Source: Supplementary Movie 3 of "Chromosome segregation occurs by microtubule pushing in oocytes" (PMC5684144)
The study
The authors use live imaging, electron tomography, laser ablation and genetic perturbation in fertilized C. elegans oocytes to ask which parts of the acentrosomal meiotic spindle, and which proteins, are needed to separate chromosomes in anaphase.

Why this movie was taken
It tests proteins proposed to act through the spindle poles or by chromosome sliding. Four fertilized oocytes in meiosis I are stacked top to bottom: control; aspm-1(RNAi); aspm-1 + lin-5(RNAi); aspm-1 + dhc-1(RNAi). ASPM-1 (Asp) is a microtubule minus-end protein at spindle poles, LIN-5 is the NuMA homologue, and DHC-1 is the dynein heavy chain (partial depletion). Green: GFP::α-tubulin (microtubules). Magenta: mCherry::histone H2B (chromosomes). Spinning-disk confocal, maximum projection of 4 z-sections 2 µm apart, one frame every 20 s, from -60 to 400 s, with time 0 at anaphase onset. Scale bar 5 µm.

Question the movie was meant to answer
How do spindle shape and chromosome movement during anaphase I compare between control oocytes and oocytes depleted of these proteins?

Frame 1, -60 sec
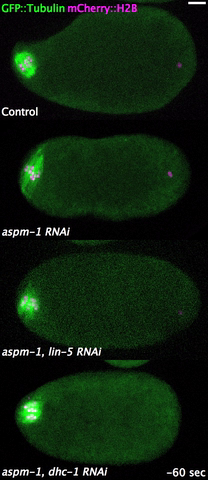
These are fertilized oocytes still completing meiosis I. Each must divide its six bivalents (paired homologues), keeping one set and discarding the other in a polar body, using a spindle built without centrosomes. In *C. elegans* oocytes, microtubules assemble around the chromosomes and motors sort them into a bipolar array. ASPM-1, LIN-5 and dynein are known to help focus minus ends into poles and to turn the shortened spindle end-on to the cortex. The experiment asks whether homologues still separate when this pole machinery is compromised, or whether forces elsewhere, perhaps from microtubules between the separating chromosomes, are enough.

One minute before anaphase onset, no oocyte has two separated chromosome sets. Every spindle sits at one end of the cell, and compact sperm DNA lies near the opposite end in the upper three. The control spindle is a compact ellipse about 8 µm long, with H2B inside dense tubulin, and it lies oblique to the cortex, so it has not yet turned end-on. After ASPM-1 depletion, the microtubules splay into a longer array along the cortex, consistent with unfocused poles; because control has not turned either, this orientation is not yet a rotation defect. Adding LIN-5 depletion leaves a diffuse, ragged-edged spindle. With partial DHC-1 depletion the spindle is compact but blunt, and an H2B spot far dimmer than a bivalent lies just outside it, possibly stray chromatin.

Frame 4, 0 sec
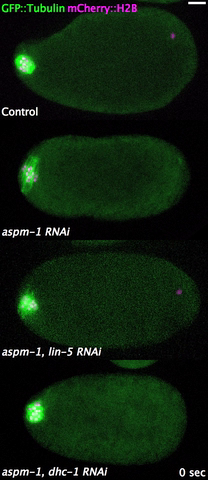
All four spindles contract as the oocytes reach anaphase onset, and no pair of clearly separated chromosome sets is visible yet. In other work, this pre-anaphase shortening follows APC/C activation and falling CDK1 activity, so these oocytes are probably making the same cell-cycle transition. The control array shortens steadily from about 8 to 6.5 µm around tightly packed H2B, while its long axis swings modestly but remains oblique to the cortex, so end-on rotation is not complete at onset.

After ASPM-1 depletion, the splayed bundles also shorten but stay nearly parallel to the cortex, with chromosomes scattered and some at the spindle edge. Contraction therefore continues without focused poles. The aspm-1 + lin-5 spindle tightens only slightly and keeps a frayed outline. In aspm-1 + dhc-1, the spindle rounds up while a wispy microtubule bundle running off it brightens and then dims, and its barlike H2B masses resolve into more spots; homologues may be starting to part, or bivalents may be tilting.

The small outlying H2B spot there comes and goes, so its identity is open.

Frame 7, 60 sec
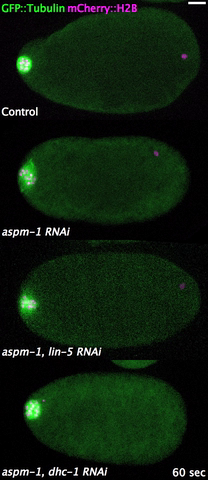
The oocytes are in early anaphase, when homologues lose cohesion and begin to part inside a spindle that is still compacting. In control, the array loses its oblique long axis by about 40 s and becomes a nearly round body some 5 µm across, with H2B spots packed inside. Any separation is still too small to show two distinct sets, and the rounding hides whether the spindle has turned end-on. In other work, such shortening precedes spindle elongation.

After ASPM-1 depletion, the splayed bundles draw in and lose their parallel order, while H2B spots spread into loose clusters, perhaps the start of segregation without focused poles. The aspm-1 + lin-5 spindle loses much of its frayed fringe, and its H2B may be parting into neighbouring masses. In aspm-1 + dhc-1, the spindle narrows and some H2B spots now lie at its edge, compatible with outward movement.

Its wispy bundle shows clearly again at 20 s, then fades by 60 s. The small H2B spot reappears at 40 s and persists to 60 s just outside the spindle, so it is probably real stray chromatin.

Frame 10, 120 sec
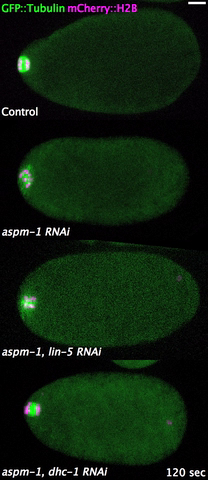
The oocytes are now segregating homologues, with the microtubule array shifting from surrounding the chromosomes to lying between them. In control, H2B resolves from 80 s into two plates parallel to the cortex, so the spindle has now turned end-on. The plates reach about 2 µm apart while the whole array still shrinks, which fits anaphase A, when kinetochore-dependent pulling is reported (PMC10775986).

The aspm-1 + dhc-1 oocyte shows separation most clearly: the sets move to the outer ends of a bright tubulin block, nearly 3 µm apart, with little tubulin beyond them. They part end-on to the cortex, as in control, perhaps because dynein depletion is only partial. That arrangement fits forces generated between the chromosomes, probably by sliding or growth of central microtubules, though position alone cannot prove pushing. In aspm-1 + lin-5, H2B sharpens into two bars that appear to part along the cortex, so this spindle has not turned. After ASPM-1 depletion alone, the outer bundles shrink to short frayed remnants and H2B forms loose, curved groups around residual tubulin, so partition is less orderly or viewed obliquely.

The stray H2B spot beside the aspm-1 + dhc-1 spindle dims and drifts away, joining neither set.

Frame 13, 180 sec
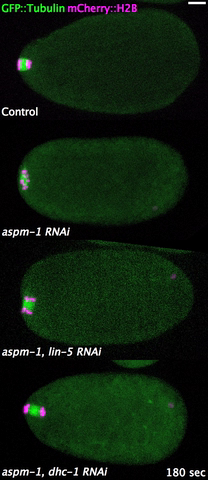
The oocytes move through mid-anaphase, and microtubules persist mainly between the separating homologues while disappearing around and behind them. In control, H2B that overlapped tubulin now forms two clean plates capping a central tubulin block. In aspm-1 + lin-5 the same change is clear: its two bars move from about 2 to 3.4 µm apart along the cortex, so homologues can begin to segregate before any rotation, though both sets stay near the cortex, which could complicate discarding one.

The aspm-1 + dhc-1 sets are still the farthest apart, about 4.5 µm, and their tubulin block lengthens and narrows between them with almost none beyond. This fits outward force from central microtubules, probably through sliding or growth, although RNAi may leave residual protein. After ASPM-1 depletion alone, the last outer bundles go and H2B spots form a narrow oval along the cortex around weak tubulin; disordered segregation or an oblique view could explain this.

The stray aspm-1 + dhc-1 H2B spot vanishes, perhaps leaving the imaged sections, while a few small tubulin foci appear in the cytoplasm.

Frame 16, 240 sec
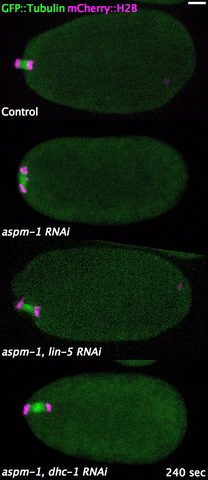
The oocytes pass from separating homologues to placing one set for disposal. In control, the gap between the plates widens to about 3.5 µm, the joining tubulin narrows, and the outer plate now projects beyond the main cytoplasm, consistent with the start of polar body extrusion.

The aspm-1 + lin-5 spindle swings from parallel to nearly perpendicular to the cortex between 180 and 220 s, as the cortex folds in on both sides of its midzone. By 240 s it has turned some 20° past perpendicular and its sets are 5 µm apart, with one projecting at the cortex. This late turning begins after homologues have separated, and probably reflects cortical contraction or residual motor activity.

After ASPM-1 depletion alone, H2B resolves into two clusters at opposite ends of a cortex-parallel tubulin block, also about 5 µm apart, with a spot between them that may be lagging. Homologues therefore do segregate, less neatly and still unrotated.

In aspm-1 + dhc-1, separation continues to about 6 µm while tubulin thins beside both sets and stays dense only in the centre, so any push must reach the chromosomes through sparse or dim microtubules.

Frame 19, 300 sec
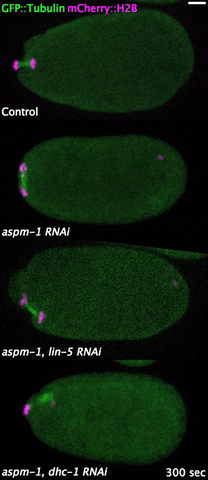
The oocytes are in late anaphase, elongating the midzone while its microtubules thin into a narrow link. Control plates move to nearly 5 µm apart as tubulin between them narrows and cytoplasm bulges beside the outer plate, probably as the actomyosin cortex contracts to shape the polar body; an actively contractile cortical network is known at this stage (PMC10569601).

After ASPM-1 depletion, both clusters keep moving apart along the cortex, to nearly 7 µm, and their tubulin slims into a thin rod. The lagging H2B spot remains between them and shifts toward one set, so elongation continues without focused poles or rotation. The aspm-1 + lin-5 spindle also lengthens to about 7 µm. It keeps turning in the same direction past perpendicular and settles obliquely, leaning the opposite way from before, with its outer set beside a cytoplasmic bulge. Whether that set will be discarded is not assured.

In aspm-1 + dhc-1, the midzone tubulin dims, swings off the line between the sets and parts from the outer one. The inner set fades steadily, probably by leaving the imaged depth, so this late geometry is weak evidence for or against pushing.

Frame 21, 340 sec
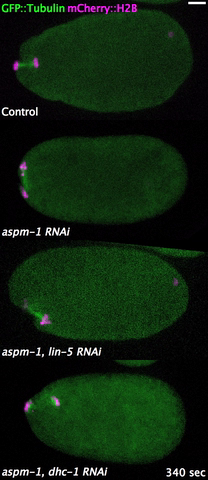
The oocytes are late in anaphase I: their midzones are breaking down, yet chromosome sets are still separating. Control plates move from about 4.7 to 5.6 µm apart, linked by an ever thinner tubulin thread. After ASPM-1 depletion, the clusters separate along the cortex by a similar amount, to about 7.6 µm, while the tubulin between them dims. The lagging H2B spot stays near one set, so it may simply be retained there.

In aspm-1 + lin-5, the sets reach about 7.5 µm by 320 s; the outer one then fades, probably by leaving the imaged depth, so its distance at 340 s is unreliable. The cytoplasmic bulge broadens but a notch persists along the spindle, and no completed polar body is visible.

In aspm-1 + dhc-1, the inner set returns as a bright bar, so its fading was probably focal. The sets creep to about 8 µm apart while midzone tubulin falls to cytoplasmic levels. Tubulin brightens beside both sets, on their facing sides; this could be early meiosis II assembly, or midzone remnants. Across conditions, much of the separation occurred while central microtubules were present, consistent with but not proving midzone-driven force.

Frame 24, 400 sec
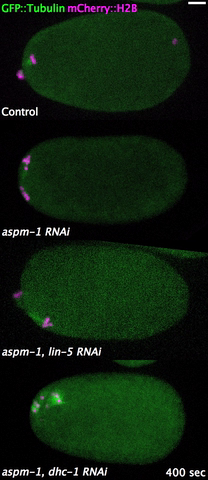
The oocytes are leaving anaphase I, and the fates of the outer chromosome sets diverge. In control, separation has plateaued just under 6 µm: the midzone shrinks to a weak tubulin patch near the inner plate and the plate-to-plate axis tilts by some 40° as the cytoplasm rounds up, leaving the outer plate at or just beyond its edge, as expected for a polar body.

The aspm-1 clusters keep separating without slowing, to more than 9 µm, as their midzone fades, but both remain along the cortex inside the oocyte. In aspm-1 + lin-5, the bulge smooths away and the sets part to about 11 µm. The outer set reappears and ends projecting past the cytoplasm, so expulsion is possible.

In aspm-1 + dhc-1, tubulin keeps brightening around both sets as their H2B bars break into spots, some of which lie between the sets. This favours meiosis II assembly over midzone remnants. The outer set draws inward, reducing the distance between sets to under 7 µm, and now lies within the rounded oocyte, so polar body extrusion has probably failed despite homologue separation. Segregation and disposal are therefore separable, and poor disposal does not imply absent anaphase force.

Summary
A *C. elegans* oocyte divides its homologues with a centrosome-free spindle, in which ASPM-1, LIN-5 and dynein normally help focus and orient the poles. At -60 s, microtubules surround the chromosomes in all four oocytes: compactly in control, splayed along the cortex after ASPM-1 depletion. The arrays contract through 60 s, and the control spindle, oblique at onset, is end-on to the cortex by 80 s. From 80 to 180 s, homologues part and tubulin concentrates between the sets, with little behind them, although partition after ASPM-1 depletion alone is clear only at about 220-240 s. By 300 s, the midzones lengthen and thin in the first three oocytes, while the aspm-1 + dhc-1 midzone swings away from the outer set.

Chromosome disposal then diverges. At 400 s, the control outer set lies at or beyond the edge of the cytoplasm, as expected for polar body extrusion. Both aspm-1 sets remain along the cortex, the aspm-1 + lin-5 outer set projects outward, and both aspm-1 + dhc-1 sets lie inside, associated with renewed tubulin.

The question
The movie answers the comparison clearly for these oocytes, but the mechanism only partly. Depletion alters spindle focusing, orientation and order, yet homologues separate in every condition. Judged against the scale bar, projected separation at 300 s is just under 5 µm in control and about 7 µm in the others; by 400 s it is under 6 µm in control, more than 9 µm in aspm-1 and about 11 µm in aspm-1 + lin-5, so depletion does not visibly reduce it. Tubulin between the sets and its scarcity behind them fit outward force from central microtubules, and argue against a strict need for focused poles. Other work assigns kinetochore-dependent pulling to anaphase A and pushing by the central array to anaphase B (PMC10775986), so the earliest separation need not share that force. One oocyte per condition, residual protein after RNAi, projection, and the lack of a direct force test prevent proof.

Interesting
Tubulin brightens beside both aspm-1 + dhc-1 sets from about 320 s, as midzone tubulin disappears and the H2B bars later break into spots. This could be early meiosis II assembly around both retained sets. I am moderately confident; longer imaging with a CDK1 activity reporter and additional oocytes would test it.

The aspm-1 + lin-5 spindle turns from parallel to perpendicular between 180 and 220 s, then continues in the same direction to an oblique tilt by 300 s, beside a cortical bulge. Another aspm-1 + lin-5 oocyte in the study, imaged with labelled dynein, shows no such swing or bulge and still separates its sets, so the turn is neither constant nor needed for separation. Cortical contraction might reorient a late spindle without normal rotation machinery. The turning is clear, the cause uncertain; imaging myosin and acutely inhibiting contractility would separate cortical from motor-driven turning.

The sperm DNA in the aspm-1 oocyte shifts roughly 15 µm between 60 and 180 s, is back by 300 s, and shifts the same way again by 380 s, dropping out of view in between and always staying in the half opposite the spindle. Cytoplasmic streaming, known to move sperm DNA and to need microtubules and kinesin-1, probably carries it, while katanin and kinesin-13 are known to limit its range (PMC11288632). The movement is clear, the explanation tentative; tracking yolk granules alongside sperm DNA, with and without kinesin-1, would test it.

